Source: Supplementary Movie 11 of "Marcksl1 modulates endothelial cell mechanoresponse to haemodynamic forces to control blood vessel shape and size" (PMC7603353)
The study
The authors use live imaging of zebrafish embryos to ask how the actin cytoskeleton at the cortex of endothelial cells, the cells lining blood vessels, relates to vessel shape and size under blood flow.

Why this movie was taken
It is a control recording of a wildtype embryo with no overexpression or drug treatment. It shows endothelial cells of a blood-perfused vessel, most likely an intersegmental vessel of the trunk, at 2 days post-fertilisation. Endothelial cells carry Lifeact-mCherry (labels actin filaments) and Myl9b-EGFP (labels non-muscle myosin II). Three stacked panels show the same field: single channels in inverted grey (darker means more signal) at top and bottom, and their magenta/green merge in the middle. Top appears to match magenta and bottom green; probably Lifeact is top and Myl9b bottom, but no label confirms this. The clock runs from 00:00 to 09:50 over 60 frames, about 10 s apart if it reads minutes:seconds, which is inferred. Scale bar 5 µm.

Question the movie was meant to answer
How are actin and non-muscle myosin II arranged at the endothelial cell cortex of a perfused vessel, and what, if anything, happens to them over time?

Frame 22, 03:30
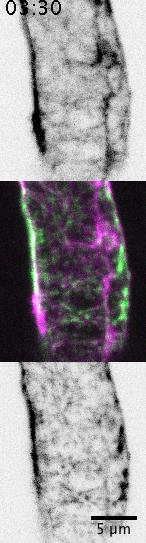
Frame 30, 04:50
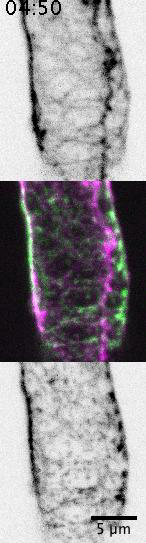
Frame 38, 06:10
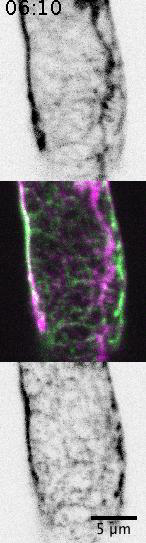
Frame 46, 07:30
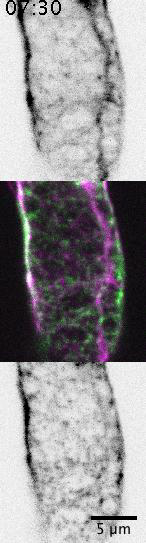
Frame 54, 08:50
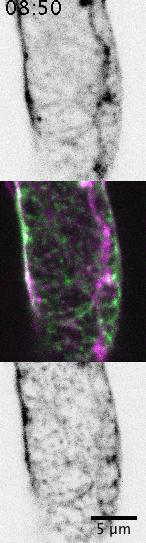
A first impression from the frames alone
A fixed myosin-poor gap in an otherwise changing row of margin myosin. Seen: while Myl9b at the outer margin switches between streaks and spots, a gap at about the same level is visible in most sampled frames from 03:20 to about 08:00. A short actin bridge from the inner band often reaches the margin near it, and the outline has a small corner there in the first half of the movie. The late myosin wedge (08:20-09:50) forms immediately beside this gap. Inference: the gap may be a boundary between two cells or two contractile segments, or an attachment to tissue outside the vessel, and the wedge may form at this existing discontinuity rather than at a random place. The notes describe the changing streaks but not a stable break between them.

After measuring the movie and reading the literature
A five-minute myosin gap at a vessel edge
Along one edge of one living zebrafish blood vessel, a stretch about 1 micrometre long loses most of its myosin, and for part of that time its actin too, for about five minutes and then refills, but three other long-lasting gaps lie on the same edge and nothing in the movie shows that this one is a special boundary.

Whether this gap is a cell boundary or an attachment cannot be tested here: there is no junction, matrix or single-cell label, and no z-stack. What follows concerns one edge of one vessel.

The first reader noticed a stretch of the right-hand outline without myosin and suggested that it is a fixed boundary where a late wedge forms. The stretch is there. After following the edge and normalising each frame, Myl9b at one level falls to about 0.3-0.6 of its flanks for some five minutes, frames 20-49, over 0.75-1.05 µm, at three of three band depths.

It is not only a loss of myosin. Lifeact dips as well, to 0.56 of its flanks in frames 31-35, and both are then close to the level of the vessel face. Only from frame 41 is actin back while myosin is still low.

It is not fixed. Myosin runs through this level in frames 13-18, the minimum shifts by about 1 µm, and in frames 50-60 these rows are the brightest of the margin. It is not alone: 4 of 11 gaps on this edge last at least 240 s, two of them longer than this one; on the left edge 0 of 6 do.

The link to corner and wedge is loose. The corner begins about 1 µm away, meets the gap in frames 31-40 and fades before the gap closes. The wedge starts near frame 52, after refilling, at the insertion of the bridge. One of four long gaps was followed by a wedge, and dense myosin already lay nearby before the gap opened.

The likeliest reading, about 60%, is a patchy cortex that parts and rejoins over minutes. One test speaks against its simplest form: surrogate margins with the same fluctuations but no preferred places gave so long a low run in only 0.4% of cases, and in 2.3% at these rows when place was kept. Some slower or local influence is therefore probable. A bundle anchored at the bridge is the first rival, about 14%; geometry, outside attachment and a cell boundary follow.

Movie 7, the only other testable recording, has shallower, wandering low spots. The source paper shows this vessel in Fig. 8c and calls the network dynamic, but plots only a box on the face. A later paper on these vessels describes myosin puncta and lines, and bundles anchored to membrane or junction (PMC12848307). What is left as new is one gap and its refilling, seen once; more margins with a junction label are needed.

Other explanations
(a) Bridge anchors a circumferential bundle and separates two contractile segments: about 14%. For: anchoring to membrane or junction is known in these vessels (PMC12848307); bridge, bump and dense myosin clusters at y about 90 in frames 1-4 and 16-17 lie within about 1.5 µm, and the duration exceeds the random model. Against: margin myosin is hardly related to myosin just inside it (rho 0.17; one shifted comparison gave 0.38).

(b) Imaging or geometry (a piece of margin leaving the imaged depth, display saturation): about 8%. For: both channels dip together in frames 28-39. Against: in 41-50 only myosin is low; flanks stay bright in the same frames; 3 of 3 band depths agree. No z-stack to test it.

(c) External attachment (matrix or mural cell): about 8%. For: an outline bump with a Lifeact nub. Against: the bump is present before the gap opens, starts about 1 µm away, and has gone by 41-45 while the gap persists to 48-49. No label to test it.

(d) Cell-cell boundary at the gap: about 7%. For: the bridge. Against: continuous myosin in frames 13-18, reduced Lifeact in 21-40, a 1-µm shift, and later a myosin peak. No junction label.

Other: about 3%.

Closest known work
Nearest: PMC12848307 (opened, Chen et al. 2025): zebrafish intersegmental vessels with Myl9b. Same: myosin changes between puncta on actin mesh and lines on circumferential bundles over minutes; bundles anchor to membrane or junctions and deform the boundary inwards. Differs: the passages read report no gap on the outer margin. Left as new: one gap of about five minutes and its order relative to a wedge, seen once.

PMC7603353 (opened, source): same vessel, general statement of remodelling, no gap described.

PMC6105311 (opened): heterogeneous circumferential actomyosin in aortic cells leaving the vessel; different tissue and process.

PMC5865161, PMC4759631, PMC5354522 (abstracts only): oscillating basal myosin in Drosophila, myosin foci in C. elegans.

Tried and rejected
Fixed gap for the whole movie: rejected; low only in about frames 20-49. 
Purely random stationary remodelling: not sufficient for the duration. 
Gap specific to myosin: rejected for frames 28-39, where Lifeact dips too. 
Wedge beside gap against random position: 61% of rows lie as near to some gap, 36% to the three main ones, so uninformative. 
Gap as predictor of a wedge: 1 of 4 long gaps, too few. 
Left edge as comparison: 6 gaps of at least 60 s, longest 130 s; shows long gaps are not general to both edges. 
Gaps as spaces between bundles: margin v just inside, rho 0.17 (shifts -0.22 to 0.38); margin v face, rho -0.25 (shifts -0.23 to 0.24); both uninformative. 
Margin Myl9b v Lifeact: rho 0.14, little above shifted rows.

